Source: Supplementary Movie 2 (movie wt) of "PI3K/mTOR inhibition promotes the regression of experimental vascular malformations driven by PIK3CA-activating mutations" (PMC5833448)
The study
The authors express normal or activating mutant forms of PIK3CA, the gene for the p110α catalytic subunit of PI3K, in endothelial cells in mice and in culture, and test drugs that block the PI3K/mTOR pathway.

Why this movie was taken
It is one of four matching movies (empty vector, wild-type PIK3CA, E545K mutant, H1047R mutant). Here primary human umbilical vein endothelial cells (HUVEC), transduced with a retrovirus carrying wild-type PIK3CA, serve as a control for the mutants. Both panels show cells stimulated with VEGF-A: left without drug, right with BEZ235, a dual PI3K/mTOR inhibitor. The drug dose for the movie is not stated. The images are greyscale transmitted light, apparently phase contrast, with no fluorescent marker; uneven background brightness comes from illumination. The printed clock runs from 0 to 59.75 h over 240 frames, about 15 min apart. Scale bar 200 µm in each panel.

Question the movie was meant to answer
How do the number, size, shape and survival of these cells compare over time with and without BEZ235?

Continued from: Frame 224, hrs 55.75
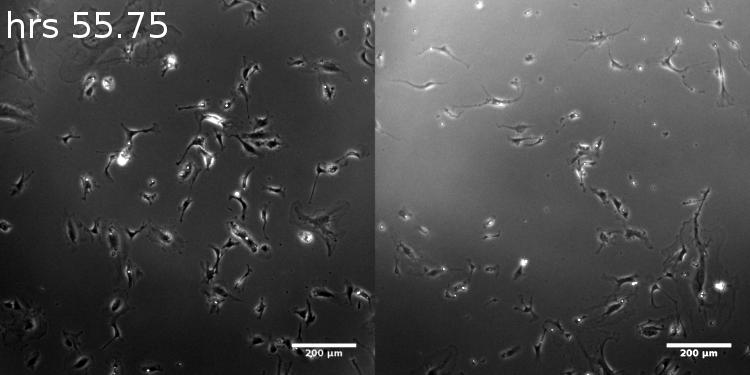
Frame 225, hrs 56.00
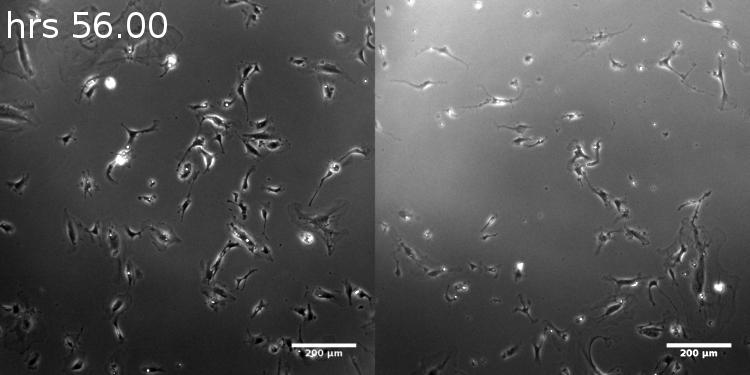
Untreated cells are again moving in both directions between rounded and spread. In the right field, an oval cell wedged between a long-tailed cell and a curved neighbour tightens into a rounder body with a bright rim, while both neighbours stay stretched out on either side. This could be early mitotic rounding, with adhesions loosening and the cortex contracting, but only division would confirm it. The small bright sphere above the arched lower-central cell has given way to a short, dark, attached cell, so it has probably re-adhered; the arched cell itself becomes knotted as it contracts. The upper-left cell is fully round and smooth again, still undivided after repeated round phases.

Under BEZ235, a small left-middle cell lengthens into a short spindle, while a cell above the mid-field chain and one in the upper right pull in their processes. The compact bright cell neither divides nor respreads. Protrusion and tail release persist, still with no clear treated division.

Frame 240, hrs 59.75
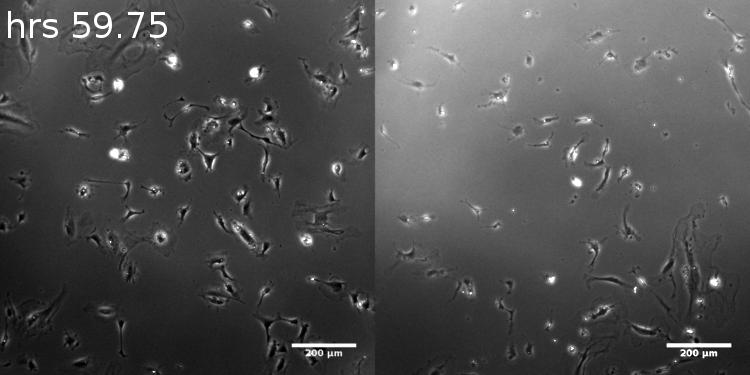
Untreated cells are still dividing at the end of the recording. A cell beside the upper central group rounds by 56.75 h, is two dark bodies by 57.50 h and two separate attached cells by 58.00 h, so mitosis still takes less than an hour there; another cell has rounded nearby by 59.75 h. The upper-left cell flattens by 56.25 h and rounds again around 57.50 h, after which it and its neighbour both round and flatten without clear daughters, supporting reversible contraction or failing mitosis. The right-field oval stays compact and undivided as its stretched neighbours withdraw, weakening its mitotic reading.

Under BEZ235, the mid-field chain breaks into short, separate cells. An attached cell there rounds into a sphere by 59.00 h and is still undivided 45 minutes later, so late mitotic entry cannot be excluded. The compact bright cell stays undivided while moving about 100 µm, and several long upper-field cells shorten.

Attachment and crawling thus outlast nearly 60 hours of inhibitor, whereas fewer clear divisions and more small cells suggest weaker growth and proliferation. The untreated cells' numerical head start and their own failing members leave any survival effect uncertain.

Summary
VEGF-A signals through VEGFR2, PI3K p110α and Akt/mTORC1 to promote endothelial growth, cell-cycle entry and survival; BEZ235 blocks PI3K and mTOR. Both populations begin sparse and attached. In the first 9 h, cells in both groups repeatedly round, split and respread, with rounding often taking about 15 minutes and division finishing within about an hour (untreated, 3.00-4.00 h; treated, 4.25-5.75 h). Treated cells keep dividing to about 15 h, including three mitoses between 12.50 and 15.00 h. After 16 h roughly ten untreated divisions can be recognised (19, 23, 29, 30, 36.5, 42, 44, 48 and 57.5 h, two of them at 19 h) against one clear treated division (32.5-34 h). From about 31 h, more treated cells are small, rounded or granular, although some respread. Untreated cells also fail: several stay round without dividing. Crawling, protrusion and tail release last to 59.75 h in both groups. Untreated central cells bundle into a column around 37-48 h, then disperse, so crowding does not become a stable sheet.

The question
The movie answers partly. Number: untreated cells remain more numerous at 59.75 h, but they started ahead (0.00 h). By a rough count both populations rise during the first day and then level off or decline slightly, as they also do in the empty-vector movie, so number alone does not separate them; cells also migrate in and out. Proliferation: division becomes rare under BEZ235 after about 15 h, but is not abolished. This fits a G1 block reached only after cells already past G1/S have divided; p110α matters most in late M and early G1 in fibroblasts (PMC10388040). Size: many late treated cells look smaller (46.25 and 59.75 h), consistent with reduced growth, but footprint is not mass, and very broad cells persist in both groups. Shape: treated cells more often look short and simple late on, yet still form long spindles (46.25 h). Survival: granular and persistently round cells appear in both, so a difference is unresolved, although BEZ235 moderately raised HUVEC apoptosis in other work (PMC3348043). As a single control among four movies, this one cannot attribute any effect to wild-type PIK3CA.

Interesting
First, crawling outlasts frequent division under BEZ235, and by the end the treated field changes its pattern about as fast as the untreated one. This is not what a transwell assay found, where BEZ235 inhibited VEGF-induced endothelial migration (PMC3348043). Random crawling may need less PI3K/mTOR activity than directed migration, or inhibition may be incomplete or fading, which the 32.5-34 h division would also fit. I am fairly sure of the persistence, not the cause. Tracking cells with an Akt reporter and FUCCI, plus phospho-Akt and phospho-S6 blots over time, would test this.

Second, some cells stay round far longer than a mitosis. One untreated cell does so from about 7 to 31 h, and a large one left of the central group from 13.5 h to at least 38 h; another untreated cell switches between round and flat at least four times between 51 and 56 h without daughters. They could be arrested in or slipping out of mitosis, poorly attached or dying. The behaviour is clear; its cause is not. Histone-reporter imaging with a caspase dye would separate these fates, and unilluminated controls would test phototoxicity.

Third, giant flat cells persist beside small ones in both groups, notably the treated right-edge cell, with lamellae some 200 µm wide. They might be senescent or polyploid, perhaps maintaining spreading independently of PI3K/mTOR. Breadth does not mean withdrawal from the cycle: broadly spread cells in both groups round up and most likely divide (untreated, 7.5-10 h; treated, 8.75-11.25 h and 32.5-34 h). I am confident the giant cells persist, but their identity is a guess. DNA content, p16/p21 staining and volume measurements would test it.

